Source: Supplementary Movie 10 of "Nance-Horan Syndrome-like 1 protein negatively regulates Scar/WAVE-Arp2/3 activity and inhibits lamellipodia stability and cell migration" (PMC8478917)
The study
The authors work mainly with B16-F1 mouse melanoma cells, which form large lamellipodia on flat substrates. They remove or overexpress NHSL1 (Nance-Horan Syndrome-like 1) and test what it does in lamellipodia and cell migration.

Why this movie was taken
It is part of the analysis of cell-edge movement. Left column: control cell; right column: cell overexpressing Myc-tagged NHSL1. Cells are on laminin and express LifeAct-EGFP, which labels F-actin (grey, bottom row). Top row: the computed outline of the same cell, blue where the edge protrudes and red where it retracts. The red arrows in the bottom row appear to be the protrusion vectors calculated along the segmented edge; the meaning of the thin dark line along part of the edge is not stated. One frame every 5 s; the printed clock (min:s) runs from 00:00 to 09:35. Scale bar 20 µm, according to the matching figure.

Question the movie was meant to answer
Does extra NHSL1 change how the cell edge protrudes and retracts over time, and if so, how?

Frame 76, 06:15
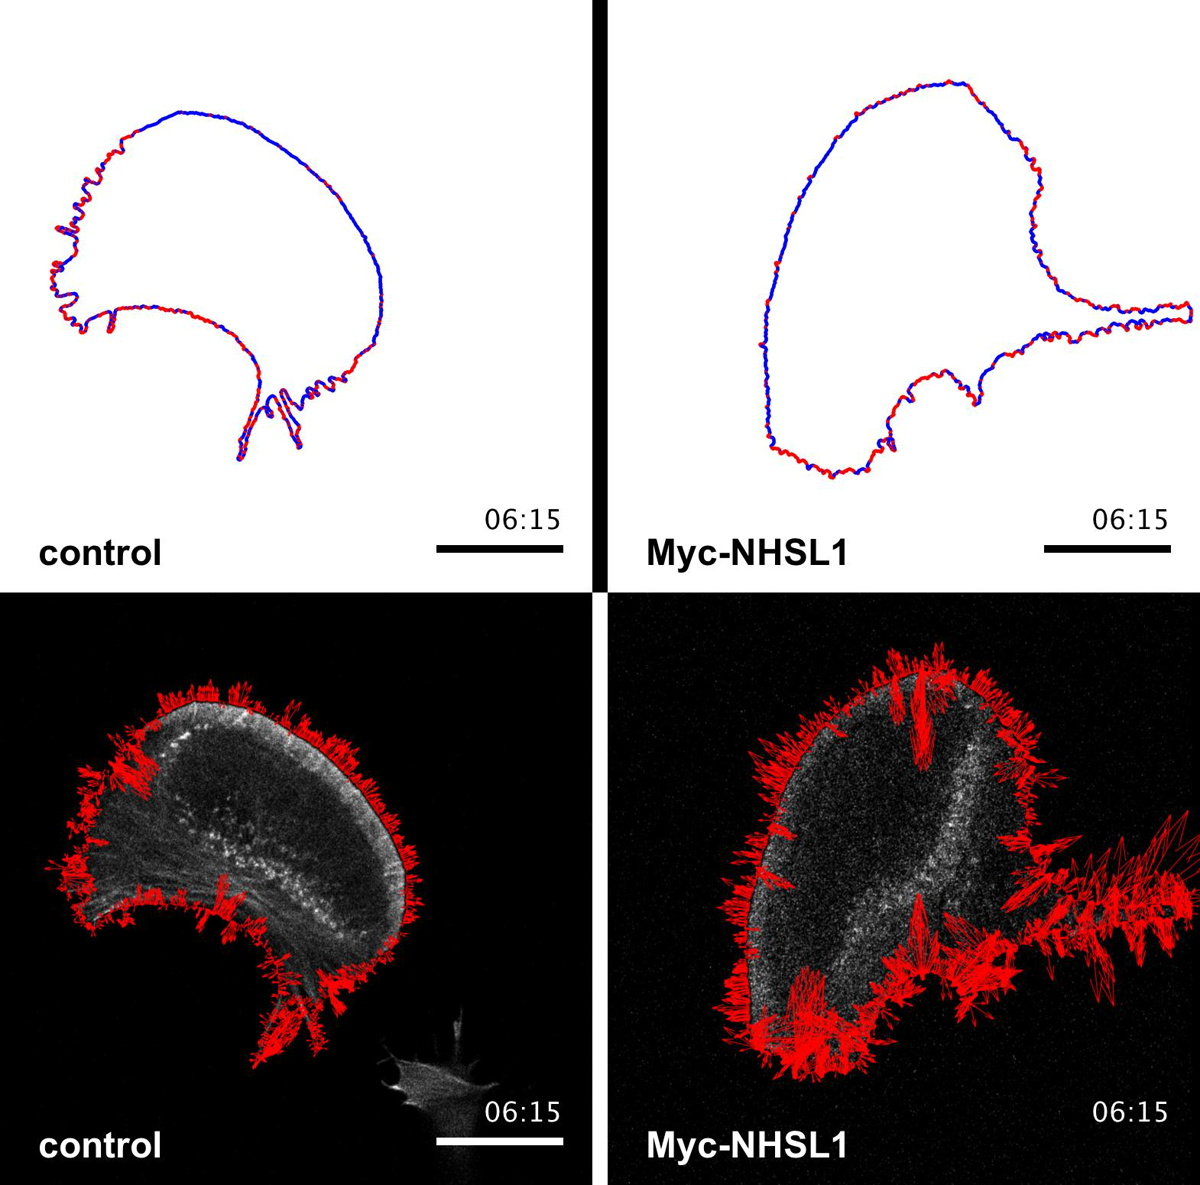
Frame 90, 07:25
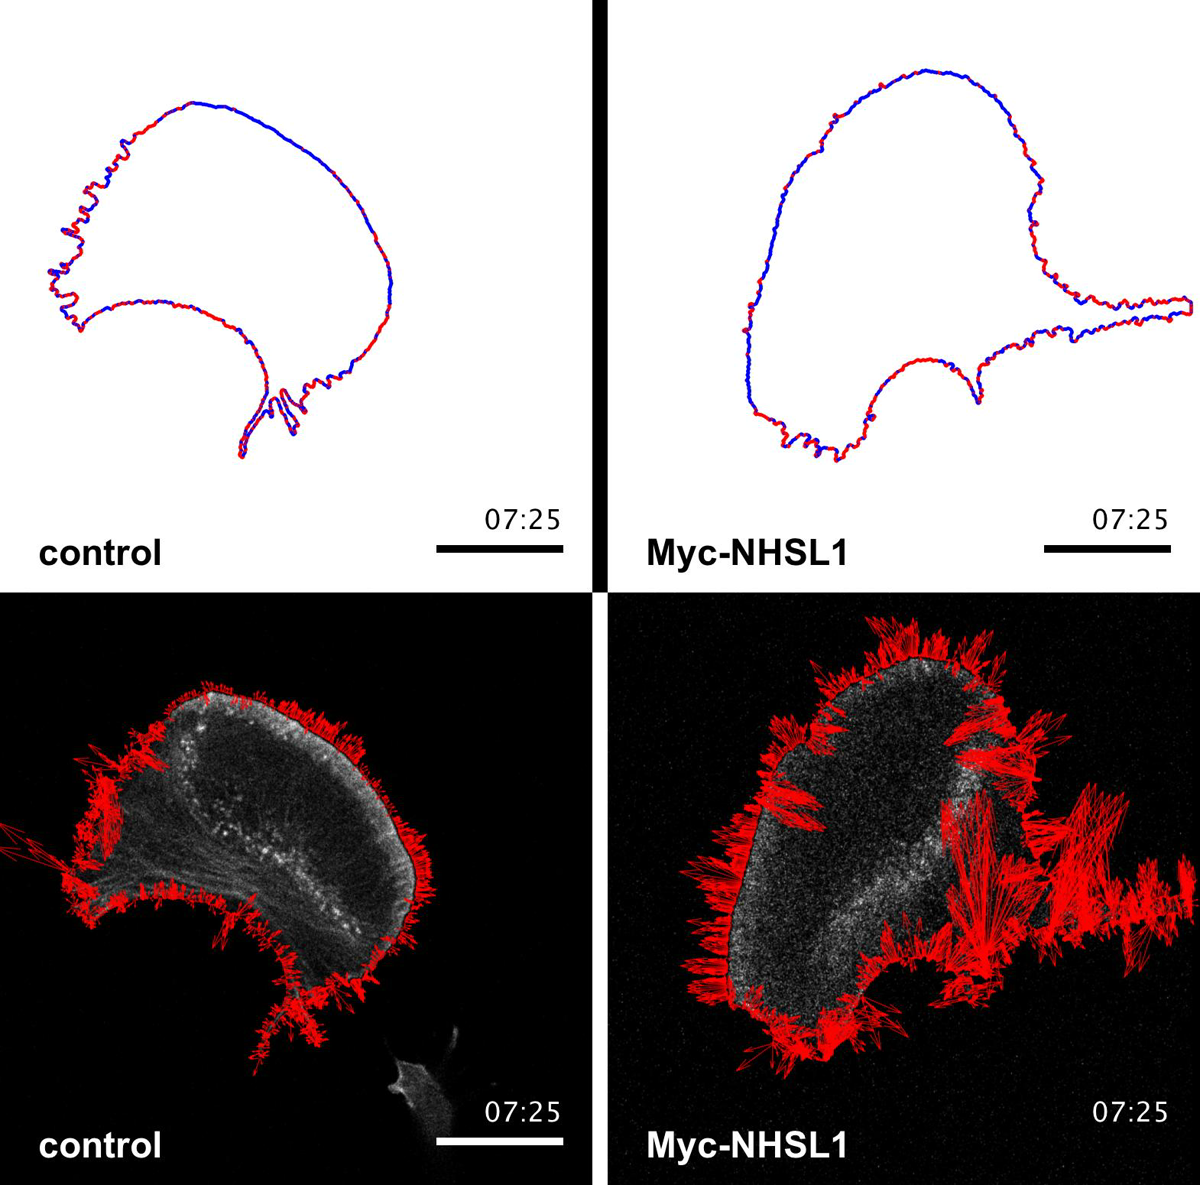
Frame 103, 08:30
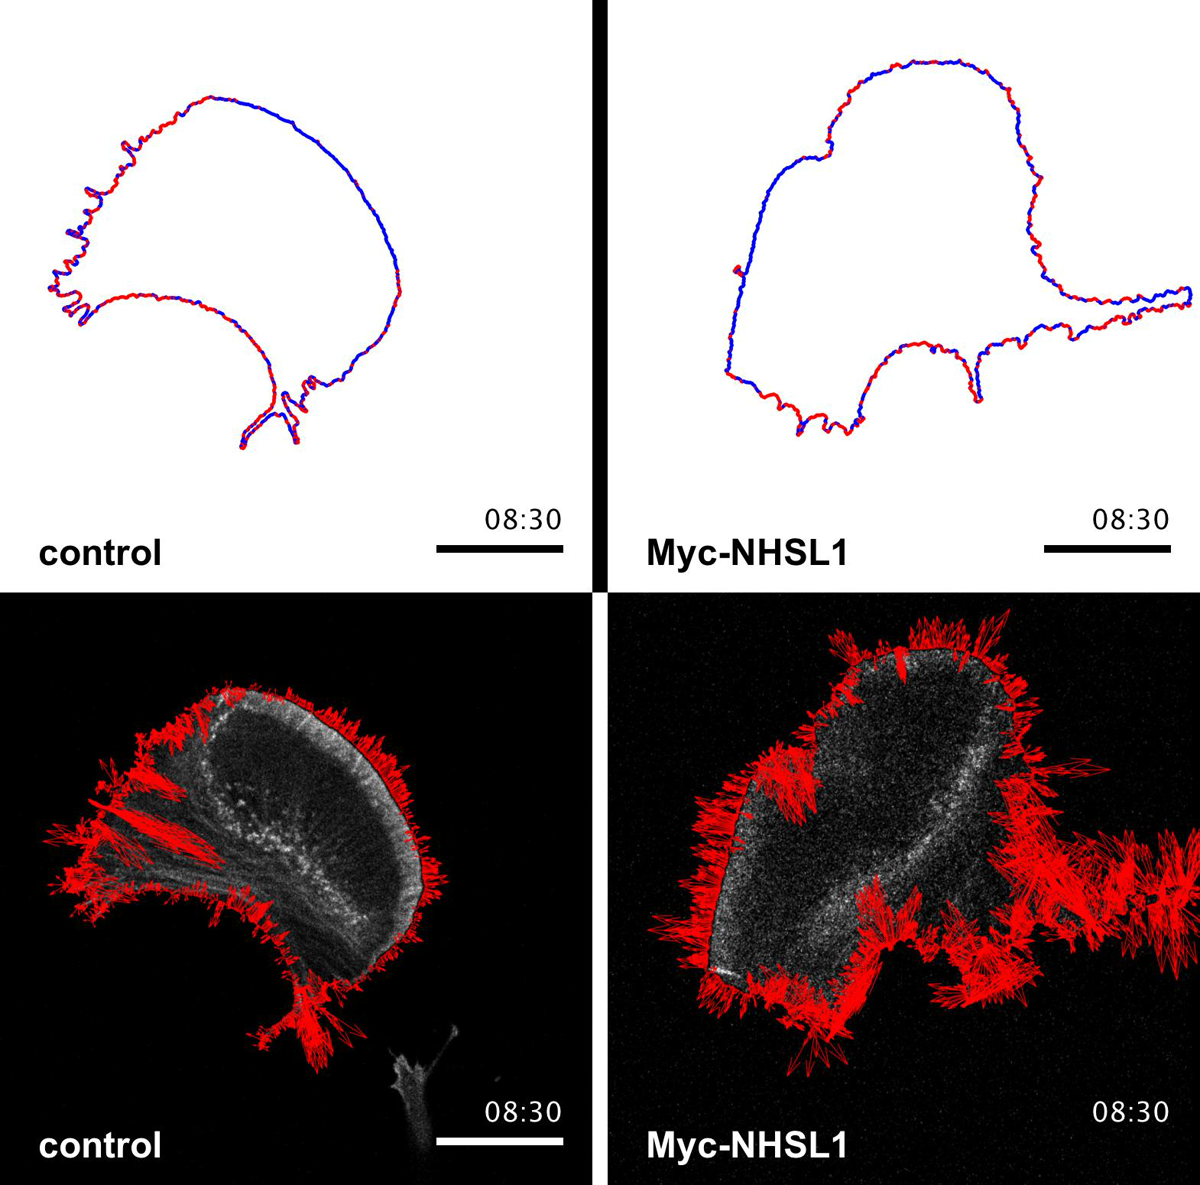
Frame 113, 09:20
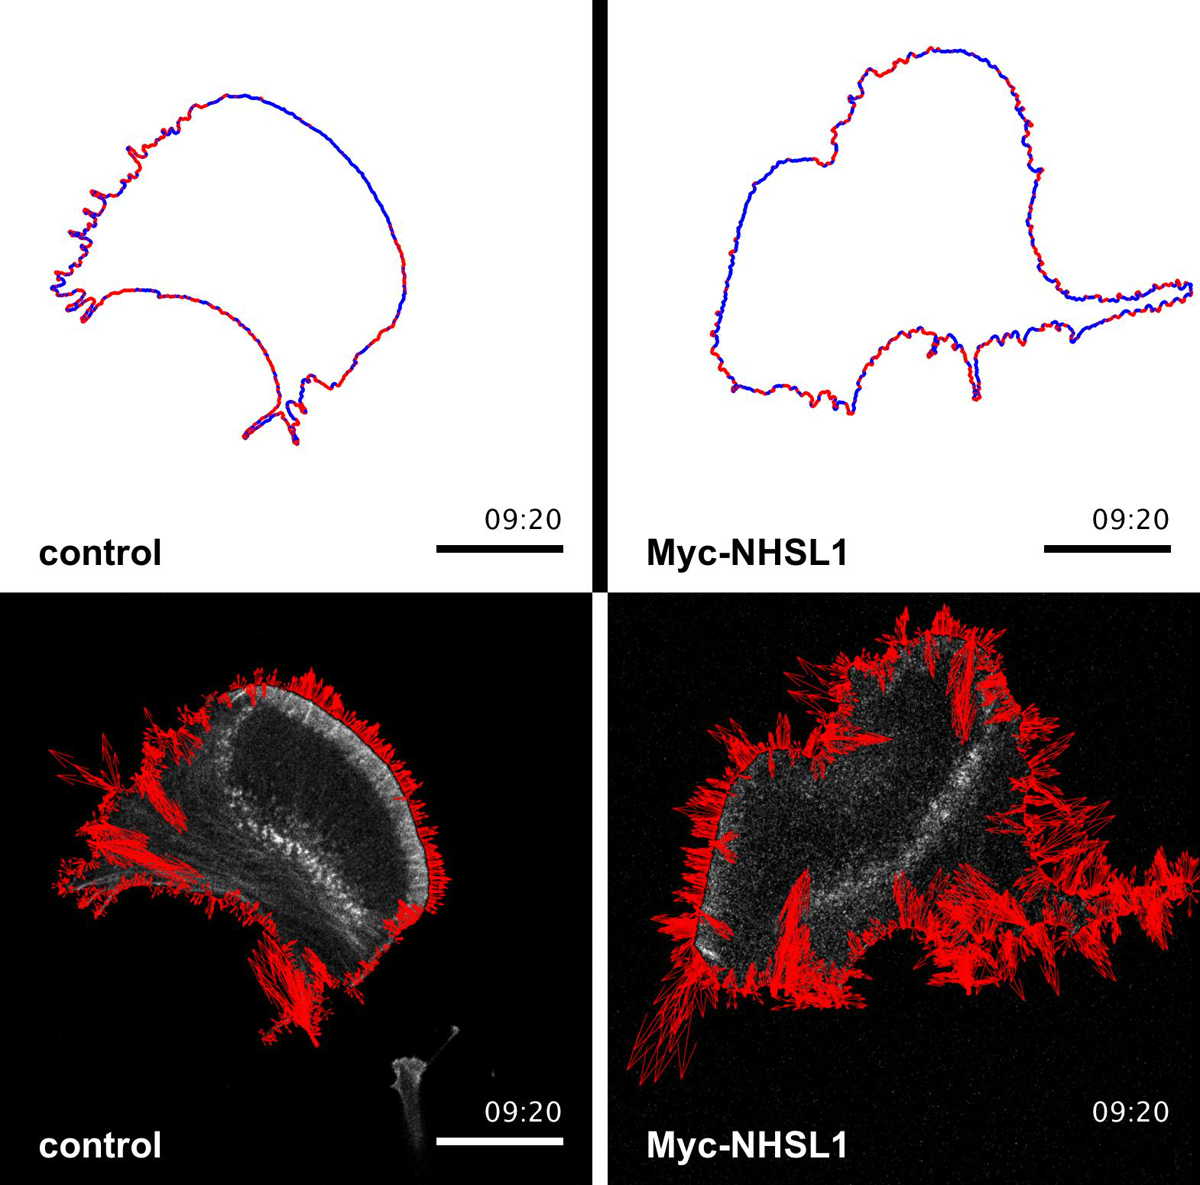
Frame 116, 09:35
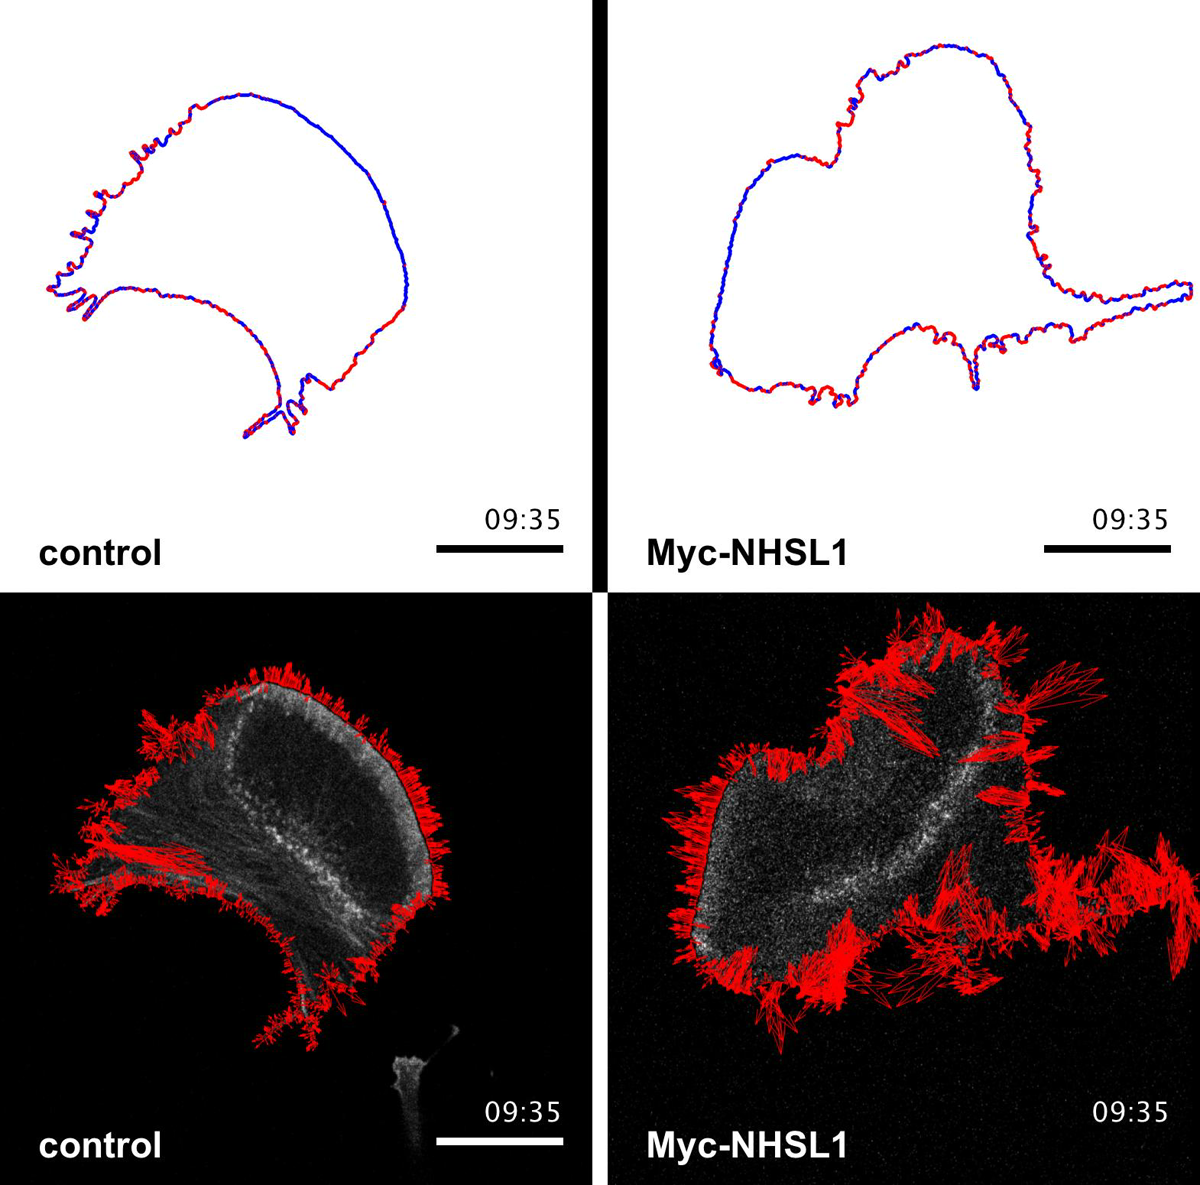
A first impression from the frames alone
A stretch of an advancing lamellipodium stalls, loses its F-actin band and splits the front into two lobes. Seen: the front is one smooth convex edge until about frame 86. A shallow dent at frames 89-90 deepens to about 6 µm by frame 113. The notch base stays put or slips back slightly while both lobes advance, and the dense LifeAct band is missing around the notch but present along both lobes. Known: ordinary protrusion-retraction cycles in many cells last tens of seconds and re-protrude, whereas this stall lasts at least two minutes without recovering. Inference: net actin-driven push fails locally while neighbouring edge is unaffected. This could come from local loss of WAVE-Arp2/3 activity (possibly favoured by extra NHSL1), faster retrograde flow, or an edge pinned to the substrate, since the base is nearly fixed in the laboratory frame. With one cell, a link to NHSL1 is not established.

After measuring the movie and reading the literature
Moving cell front stalls locally and splits
In one melanoma cell making extra NHSL1, a small stretch of the smoothly advancing front lost its dense actin rim, stopped and then slipped back for over two minutes while the front on both sides kept moving; why it happened was not tested.

A B16-F1 cell on laminin normally advances behind one continuous sheet of branched actin. In the Myc-NHSL1 cell of Movie 10 this sheet breaks inside the front. This is one event in one of nine cells viewed. Its cause was not tested: the movie carries only LifeAct, with arrows over the edge, and no test of WAVE, actin flow or the substrate can be run on it.

Until about frame 85 the upper-middle front advances at 1.8 µm/min like its neighbours; it then moves at -1.1 µm/min. The dent reaches 6.6 µm by frame 115 and is present in the outline and in the raw LifeAct. Three details change the first reading. The base is not pinned: it slips back about 2.8 µm. The lower lobe accelerates to about 3 µm/min. The stalled stretch ends wider than it began, though not steadily. The actin rim at the notch dims relative to the lobes in five of six windows before the stall (0.80-0.86; one at 0.94), then falls to 0.65, and a diffuse zone 6-8 µm deep replaces it. With one event this is a hint that dimming comes first, not a rule.

In Movie 6 a cell with NHSL1-EGFP and the WAVE-complex subunit Abi1 forms a 4-4.7 µm notch where Abi1 drops strongly and NHSL1 drops less. Three points weaken it: the adjoining flank had almost stopped earlier, loss and slowing coincide in 80 s bins, and Abi1 also fell along edges that still advanced. A late notch in one Scar/WAVE-binding mutant cell is by eye only. Two controls and one knockout cell show no interior notch, only flanks that shut off along the edge. Two of five against zero of three says nothing about NHSL1.

The best reading is a local collapse of the branched-actin sheet (about 65%). A cycle caught before recovery, or a substrate defect that tripped the edge, remain possible. WAVE loss at this notch and a role for NHSL1 are inference.

The paper already reports the general fact: a shorter uninterrupted lamellipodium with extra NHSL1 (Fig. 10d). Its still of this cell predates the notch. A referee asked for NHSL1 timing against retraction and the authors deferred it. Supplementary figures and source data were not opened. B16 lamellipodium collapse and instabilities that normally relax are known. This is a clear example of a known kind; many cells imaged faster would be needed for more.

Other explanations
1. Ordinary protrusion-retraction cycle caught before recovery (about 13%). For: the film ends before its fate is known. Against: more than 2 min without recovery. 
2. Edge pinned or first tripped by debris or a laminin defect (about 12%). For: onset at a point, contours converge near one place. Against: base slips back 2.8 µm, the stall widens. No phase contrast, so not excluded as the trigger. 
3. Faster retrograde flow or contraction leading, with assembly unchanged (about 7%). For: diffuse F-actin grows behind the notch and the edge moves back. Against: modest rim dimming first. Not measurable here. 
4. Fold or ruffle lifting the edge (about 3%). For: diffuse brighter patch behind the notch. Against: broad and dim, not a bright line. 
5. Segmentation artefact: excluded; the raw LifeAct shows the notch. 
Separate question, NHSL1-specific or generic: undecided. Flank shut-off in the control and knockout cells and the by-eye SW-mutant notch (1 cell) lean to generic machinery.

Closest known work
Nearest opened: PMC8478917 (source). Same: interruptions of the lamellipodium by retractions are more extensive with extra NHSL1, shown as averages, with this very movie. Left as new: only the description of one persistent, deepening notch with local rim loss. 
PMC5364437 (passages opened): B16 lamellipodium persistence measured as time to collapse or retraction; collapse is known in this line. Differs: whole lamellipodium, formin knockdown. 
PMC9033267 (passages opened): leading-edge instabilities in HL-60 emerge, grow and relax, almost 100-fold faster than protrusion-retraction cycles. Differs: this dent does not relax. 
PMC10272187 (passages opened): NHSL1 in a WAVE Shell Complex at the B16-F1 lamellipodial edge; migration persistence. No local notch in the passages read. 
Search openings only, not opened: PMC3914813 (transient lamellipodia, protrusions travelling along the perimeter), PMC12088397 (pseudopod splitting), PMC11871229 (nhsl1b in zebrafish).

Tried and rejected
First LifeAct band measurement hit its registration limit; band values discarded, redone with per-frame registration and a peak measure. 'Notch base nearly fixed': rejected, it moves back. 'Neighbouring edge unaffected': the lower lobe speeds up, and the upper lobe dims and its flank joins the retraction late. NHSL1 accumulating before retraction: not seen in Movie 6, it falls. Movie 6 as a clean repeat: withdrawn, because the adjoining flank had stalled first. Steady sideways spread: weakened, arc lengths go 7-9, then 4-5, then 17-19 µm. Persistent difference between NHSL1 and control cells: 2 of 5 against 0 of 3, uninformative. Hull measurements in the Movie 1 and 7 cells mix notches with rear concavities, so these are by eye only.

